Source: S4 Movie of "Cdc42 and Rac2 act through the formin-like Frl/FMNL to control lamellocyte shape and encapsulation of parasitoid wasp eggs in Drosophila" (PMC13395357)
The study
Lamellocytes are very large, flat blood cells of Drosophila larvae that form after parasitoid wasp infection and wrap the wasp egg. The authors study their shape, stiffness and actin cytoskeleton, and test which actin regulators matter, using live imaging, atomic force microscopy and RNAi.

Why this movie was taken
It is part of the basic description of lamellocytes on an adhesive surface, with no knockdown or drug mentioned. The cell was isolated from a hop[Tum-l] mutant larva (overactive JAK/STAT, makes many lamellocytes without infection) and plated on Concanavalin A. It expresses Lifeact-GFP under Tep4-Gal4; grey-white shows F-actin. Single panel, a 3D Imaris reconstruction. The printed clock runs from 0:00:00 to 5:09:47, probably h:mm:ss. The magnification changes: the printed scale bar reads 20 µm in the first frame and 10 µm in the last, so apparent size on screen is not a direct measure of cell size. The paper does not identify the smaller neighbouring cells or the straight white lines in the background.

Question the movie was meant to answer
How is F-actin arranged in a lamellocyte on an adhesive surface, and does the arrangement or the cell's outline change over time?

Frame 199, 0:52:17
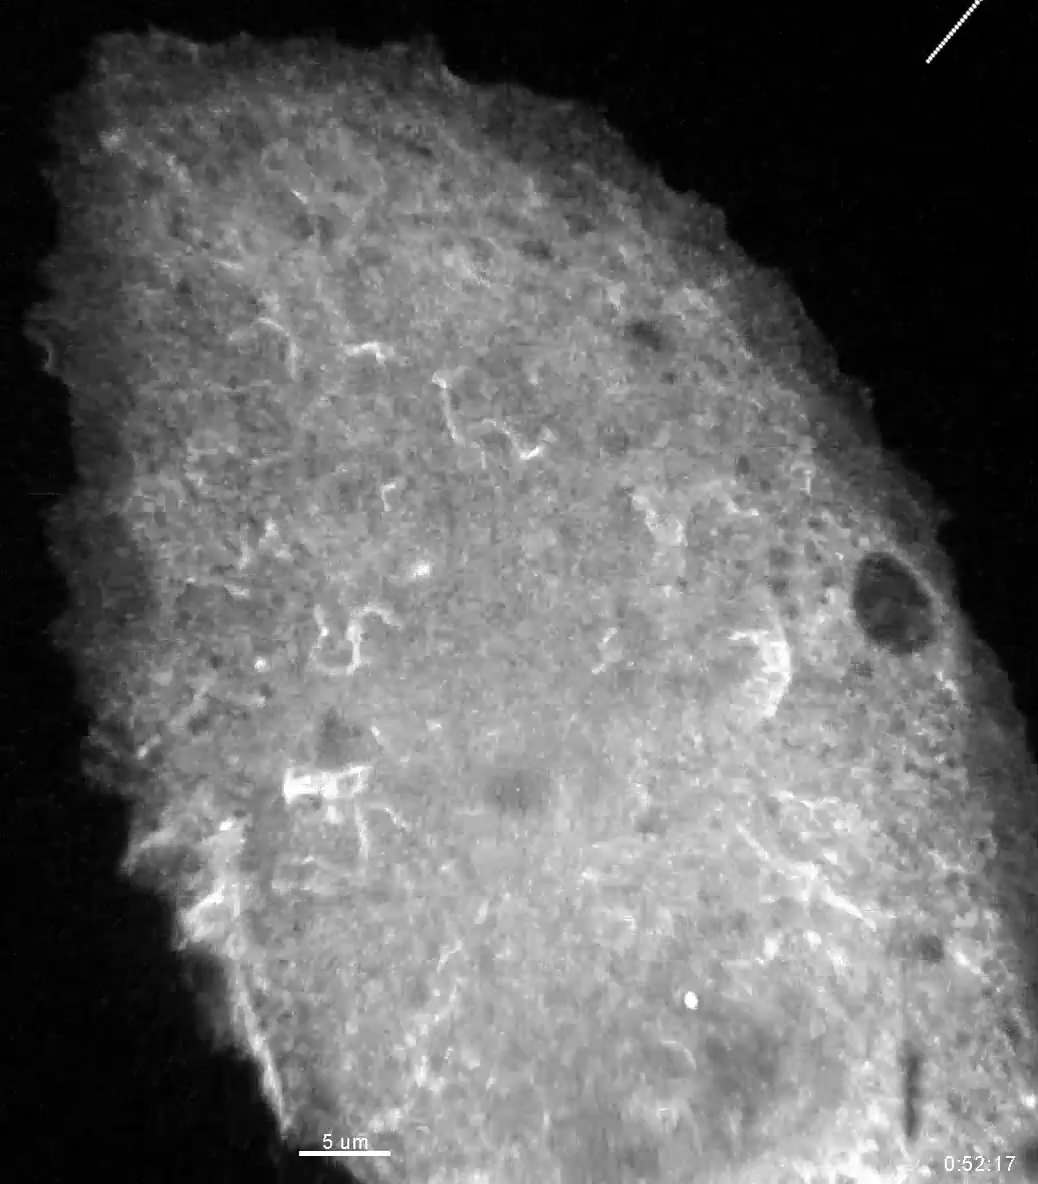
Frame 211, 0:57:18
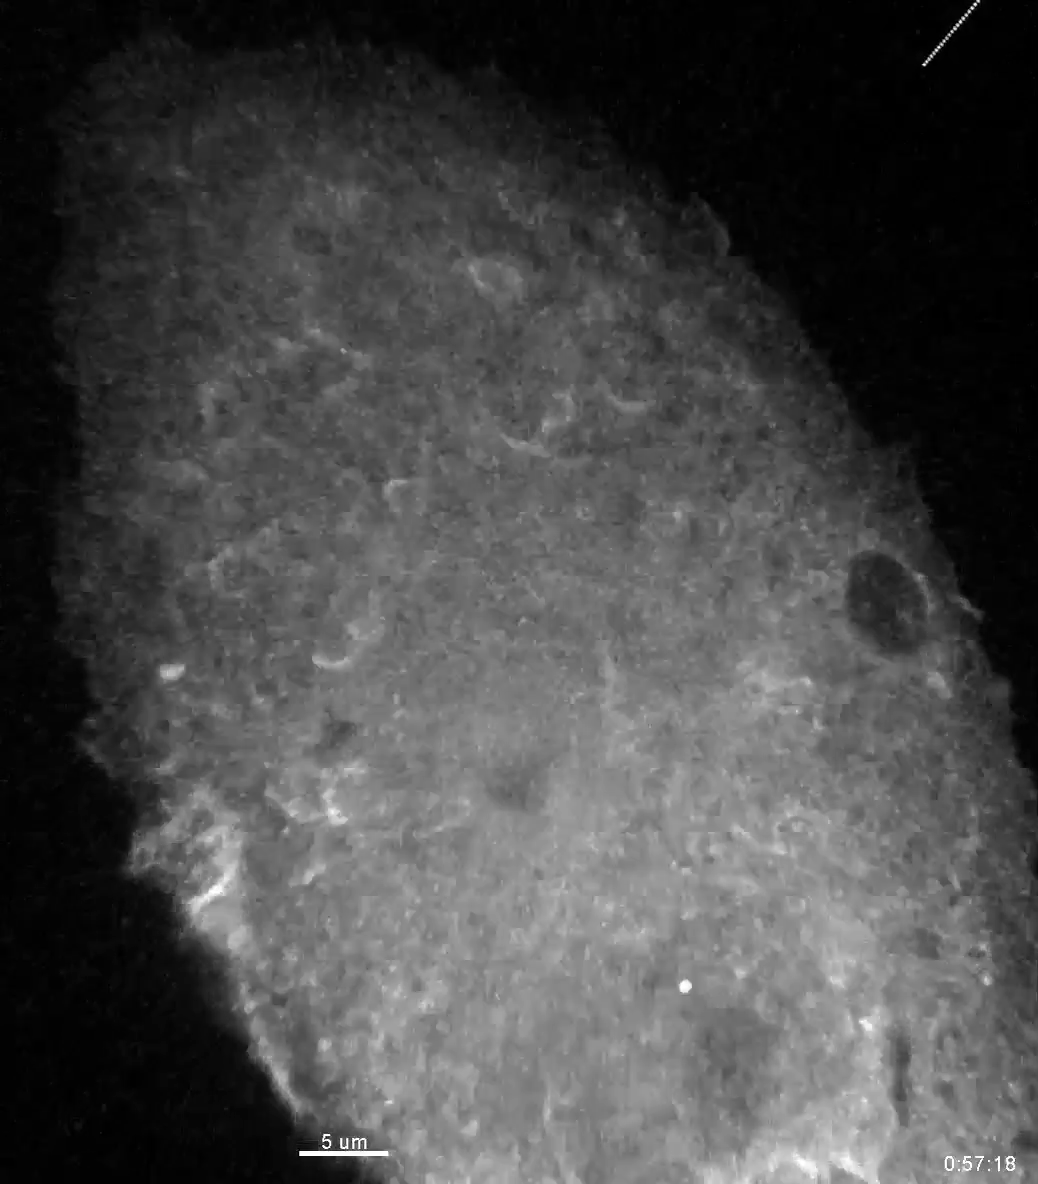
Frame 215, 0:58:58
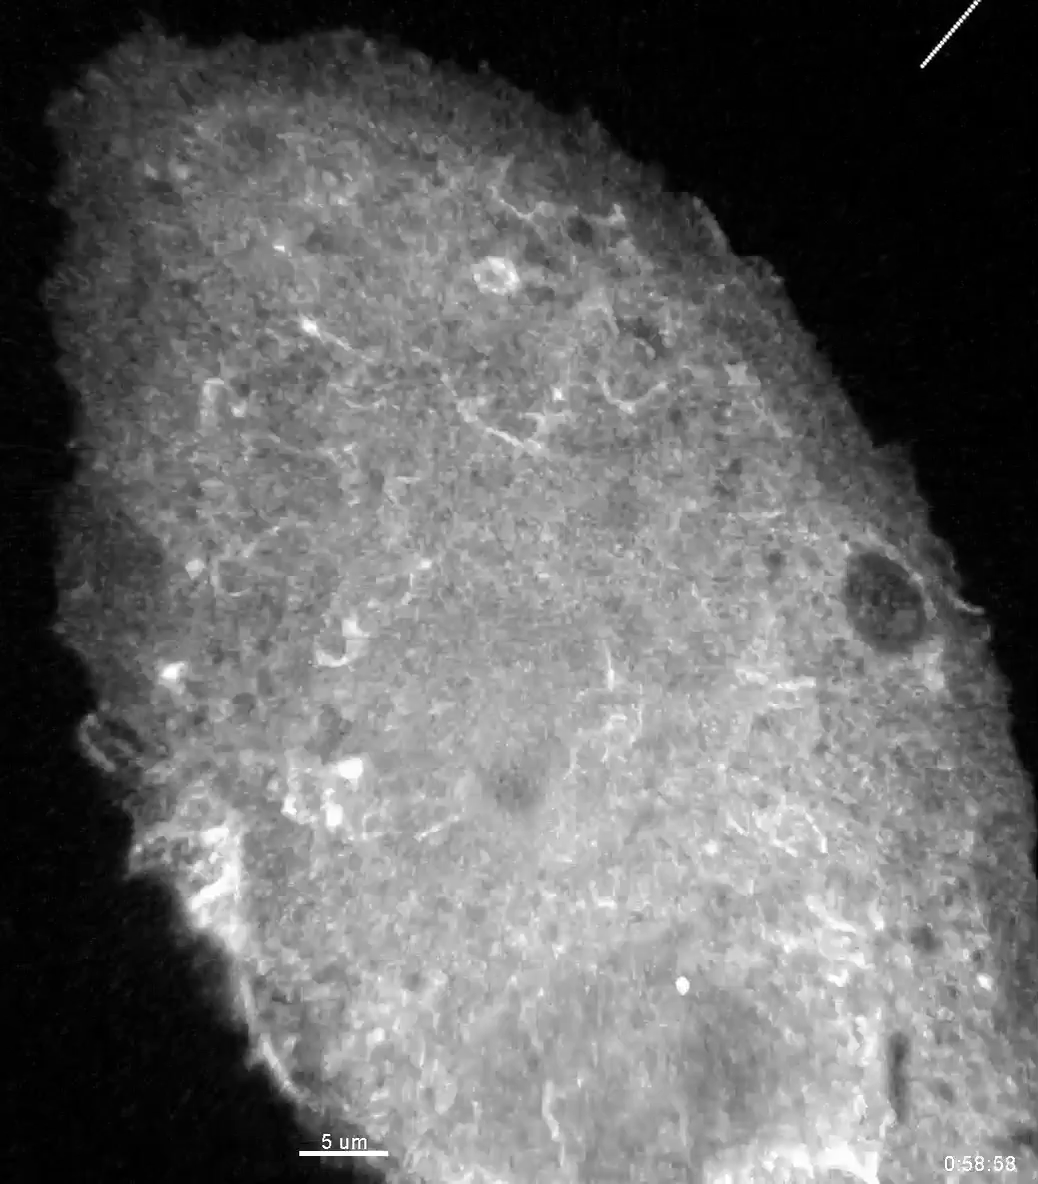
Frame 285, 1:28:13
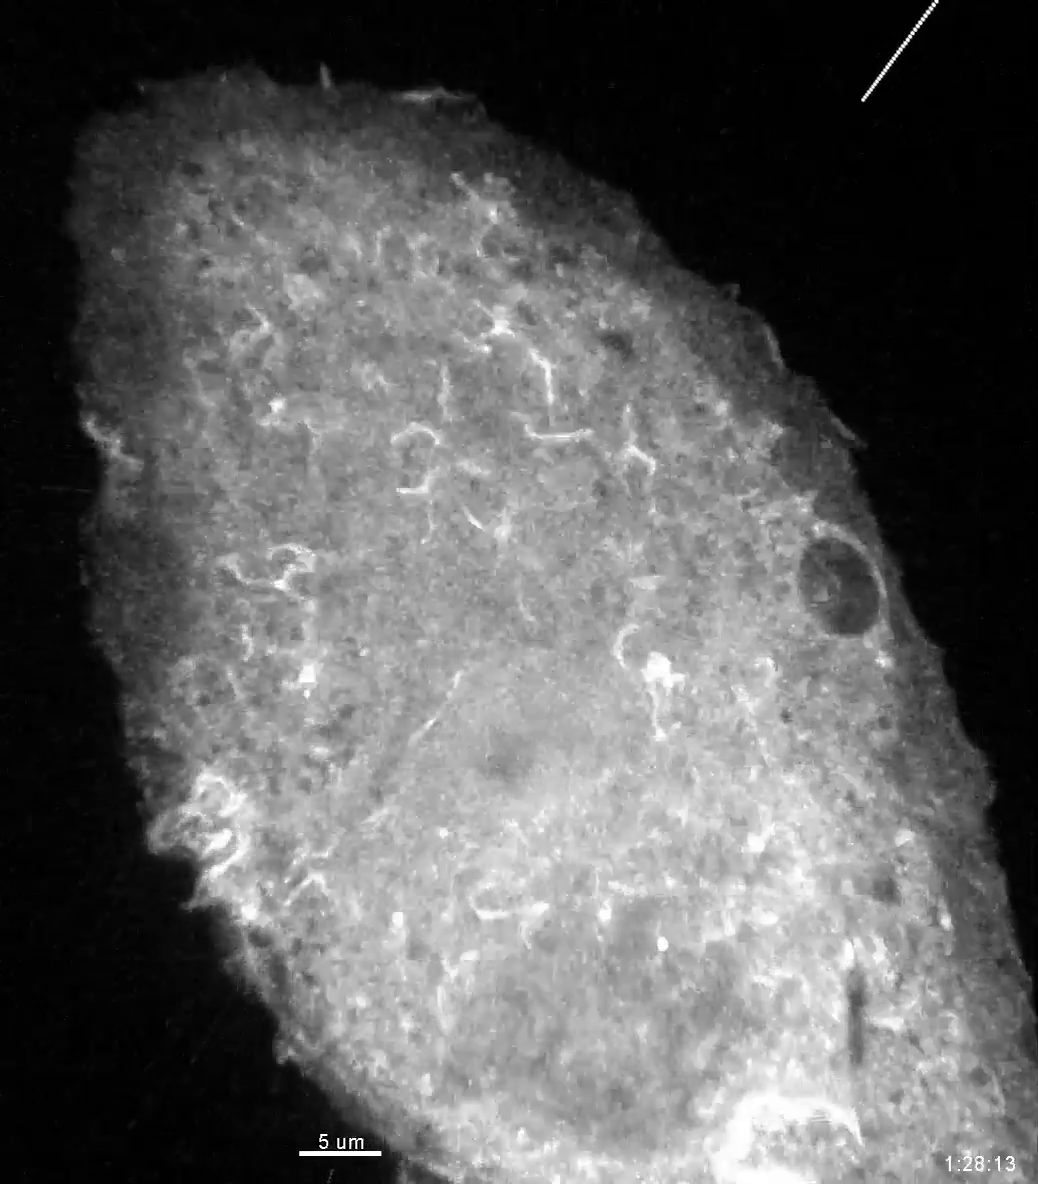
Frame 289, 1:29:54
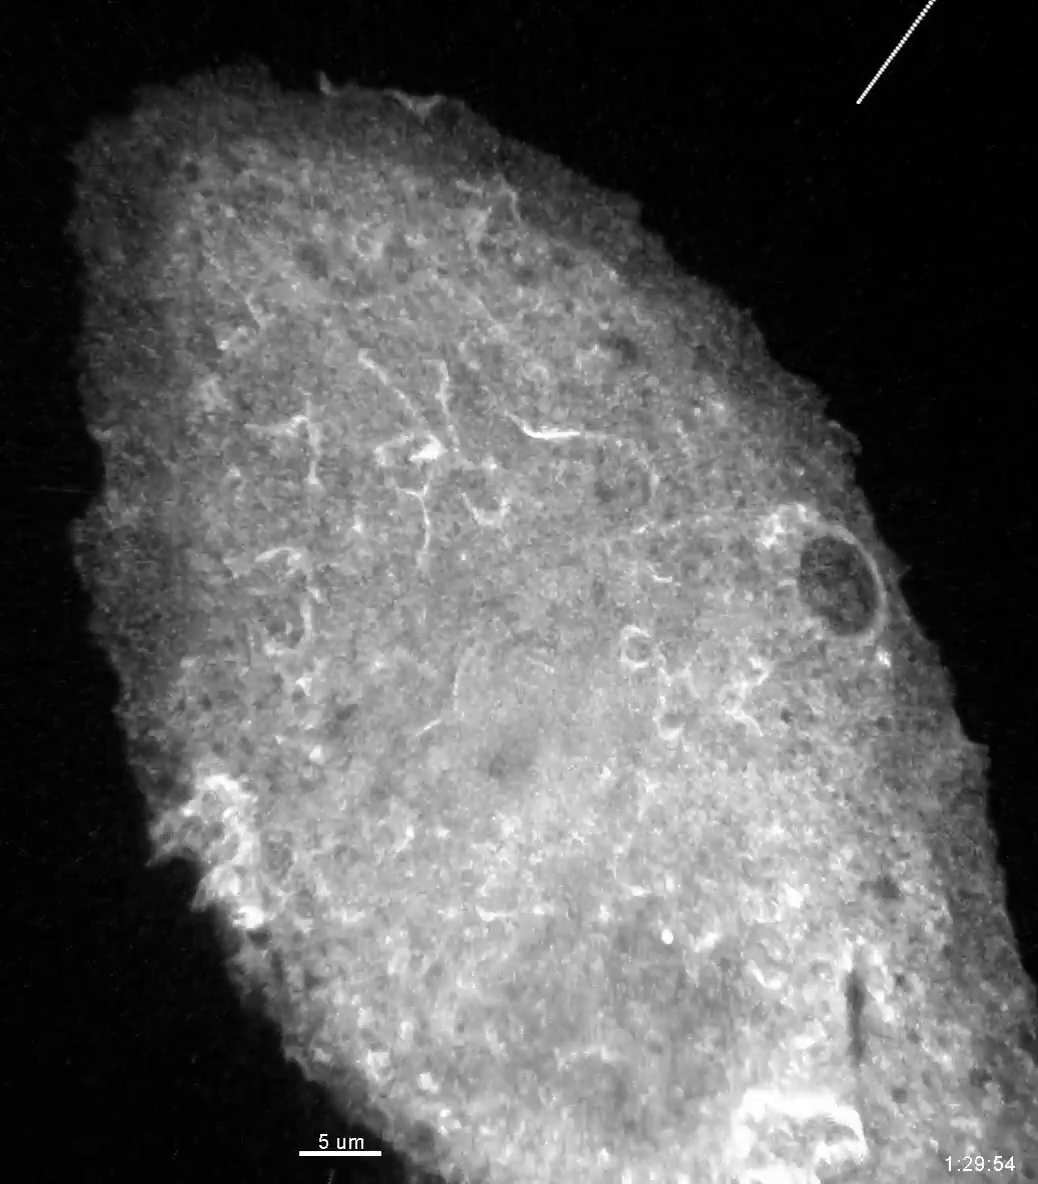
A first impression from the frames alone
A large actin ring builds from a patch, closes within about 45 minutes, and is found at the same place hours later. Seen: an actin-rich patch at about 0:50 becomes an arch, then a hook, then a nearly closed ring about 9 by 5 µm by 1:35. At 5:09 a ring of about 8 by 10 µm, filled with smaller loops, sits at nearly the same place. Established: circular dorsal ruffles in many cells last only minutes to tens of minutes and then close or expand. Inference: this may be a pinned, unusually long-lived circular ruffle, a stalled uptake cup, or a fold around an attached object. The site was out of view from about 1:40 until the final tilt, so continuity is not shown.

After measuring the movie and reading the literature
Hours-long actin rings in fly lamellocytes, already reported
A bright actin ring roughly 8 µm wide appears in one spread fly lamellocyte, and a ring is again there hours later; in one cell of a sister movie a similar ring lasts more than six hours without a break, and the paper already marks that ring with arrows in a figure.

Two tests the claim needs could not be run: the ring site is out of view from about 1:40 until the final tilt, and no membrane, adhesion, dextran or transmitted-light channel shows what the ring is.

What is seen, in one cell: a hop[Tum-l] lamellocyte has no ring at its blunt end at time zero, when that end is wholly in view. By about 1:16 an arch is visible, and the tilt at 1:39:48 shows a nearly closed ring about 8-9 µm wide. In the last 20 minutes of that view its pattern persists longer than that of four areas of ordinary ruffles. A closed, partitioned ring is present at 5:09.

Several measurements go against the first account. The growth from a patch at 0:50 is partly the site sliding into the picture, so the 45-minute closing time is not secure. The late ring is about 7-8 µm, one diameter, from the early one relative to the slit, although slit and oval keep their spacing. Mean brightness at the site rises less than in the reference area; only the fraction of saturated pixels climbs, from 4.5 to 24%. One ring or two is therefore close to even.

Continuity is seen in one other cell. In S3, same genotype and coating, a dot cluster becomes a ring about 5 µm across, widens to about 8 x 9 µm while joining a second ring, and a bright object is found there in 386 of 386 one-minute frames to 8 h; eight control positions give 0-2 of 78. Roughly ten other cells in that field show no comparable ring by eye, so this is an occasional structure, not a property of lamellocytes in general. Of four movies opened, only S3 shows both assembly and hours-long life; S7 has a looped cluster in an unidentified neighbour, and S8 is too short.

The source paper has this. Its text describes large circular ruffles and vesicles with intense ring-like actin, citing S3 and S4, and Fig 1E arrows the S3 structure from 1 to 7 h. Lifetime and assembly are not stated in the passages read; the response letters were unreadable.

Nature and mechanism are untested. Pinned circular ruffles that outlive normal ones are known in other cells; an actin-coated vacuole, a stalled cup, a fold or an adhesion ring also fit. The finding is real in kind, already shown in print, and scored low.

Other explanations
1. Pinned or stalled circular dorsal ruffle, about 0.3 as physical nature. For: pinned ruffles that outlive normal ones are published (PMC5481797); the authors use the word ruffle. Against: dense internal partitions, and S3 starts from dots rather than an open wave.
2. Actin-coated vacuole, stalled macropinocytic or phagocytic cup, or adherent object, about 0.3. For: authors also say 'vesicles'; dark lumen. Against: no object visible, but no transmitted light in S3, S4 or S7, so untested.
3. Podosome-rosette-like adhesion ring on the coated surface, about 0.2. For: S3 dot cluster, ring, widening, joining of a second ring. Against: no adhesion marker or substrate-plane image; bright columns through the cell thickness at other sites in side view do not favour a thin ventral structure, though axial blur prevents a decision.
4. Local membrane fold, about 0.2. For: S3's cell folds and retracts around its ring. Against: closed ring with partitions on a flat cell in S4.
5. Artefact, under 0.05: saturation exaggerates contrast but the ring keeps its form while the view tilts at a fixed clock.
6. Separate question: two unrelated rings in S4, about 0.45, because of the gap and the shift.

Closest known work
PMC13395357 (opened: passages, Figs 1-3), the nearest: same structure, S4 cited for it, sister ring arrowed at 1-7 h. Left as new: only an explicit lifetime and the dot-to-ring assembly sequence, in one S3 cell. PMC5481797 (passages opened): circular dorsal ruffles pinned at the cell boundary stall and last considerably longer than normal; differs in cell type, and hours-long rings in lamellocytes are not its subject. Abstract only: PMC4289068 (periodic circular ruffles in fibroblasts); PMC12111861 (actin waves, cups, sealing zones); PMC9560619 (podosome rosettes in frustrated phagocytosis); PMC7349765 (wasp venom, actin around vacuoles in plasmatocytes).

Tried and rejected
Following the main ring through the side view: site outside the image from about 1:40. Left-edge cluster as a second continuous ring: bright edge patch from about 0:11, two closed rings at 5:09, but the side-view brightness peak wandered between columns, so the tracker was not specific and continuity is not claimed. Brightness gain as proof of actin accumulation: mean values went against it. Dorsal or ventral position from the tilt: undecided because of axial blur. First S3 tracker with a high threshold gave erratic areas, 7-511 px; replaced by a lower-threshold, re-centring one with control positions, whose controls were fixed, not re-centring.

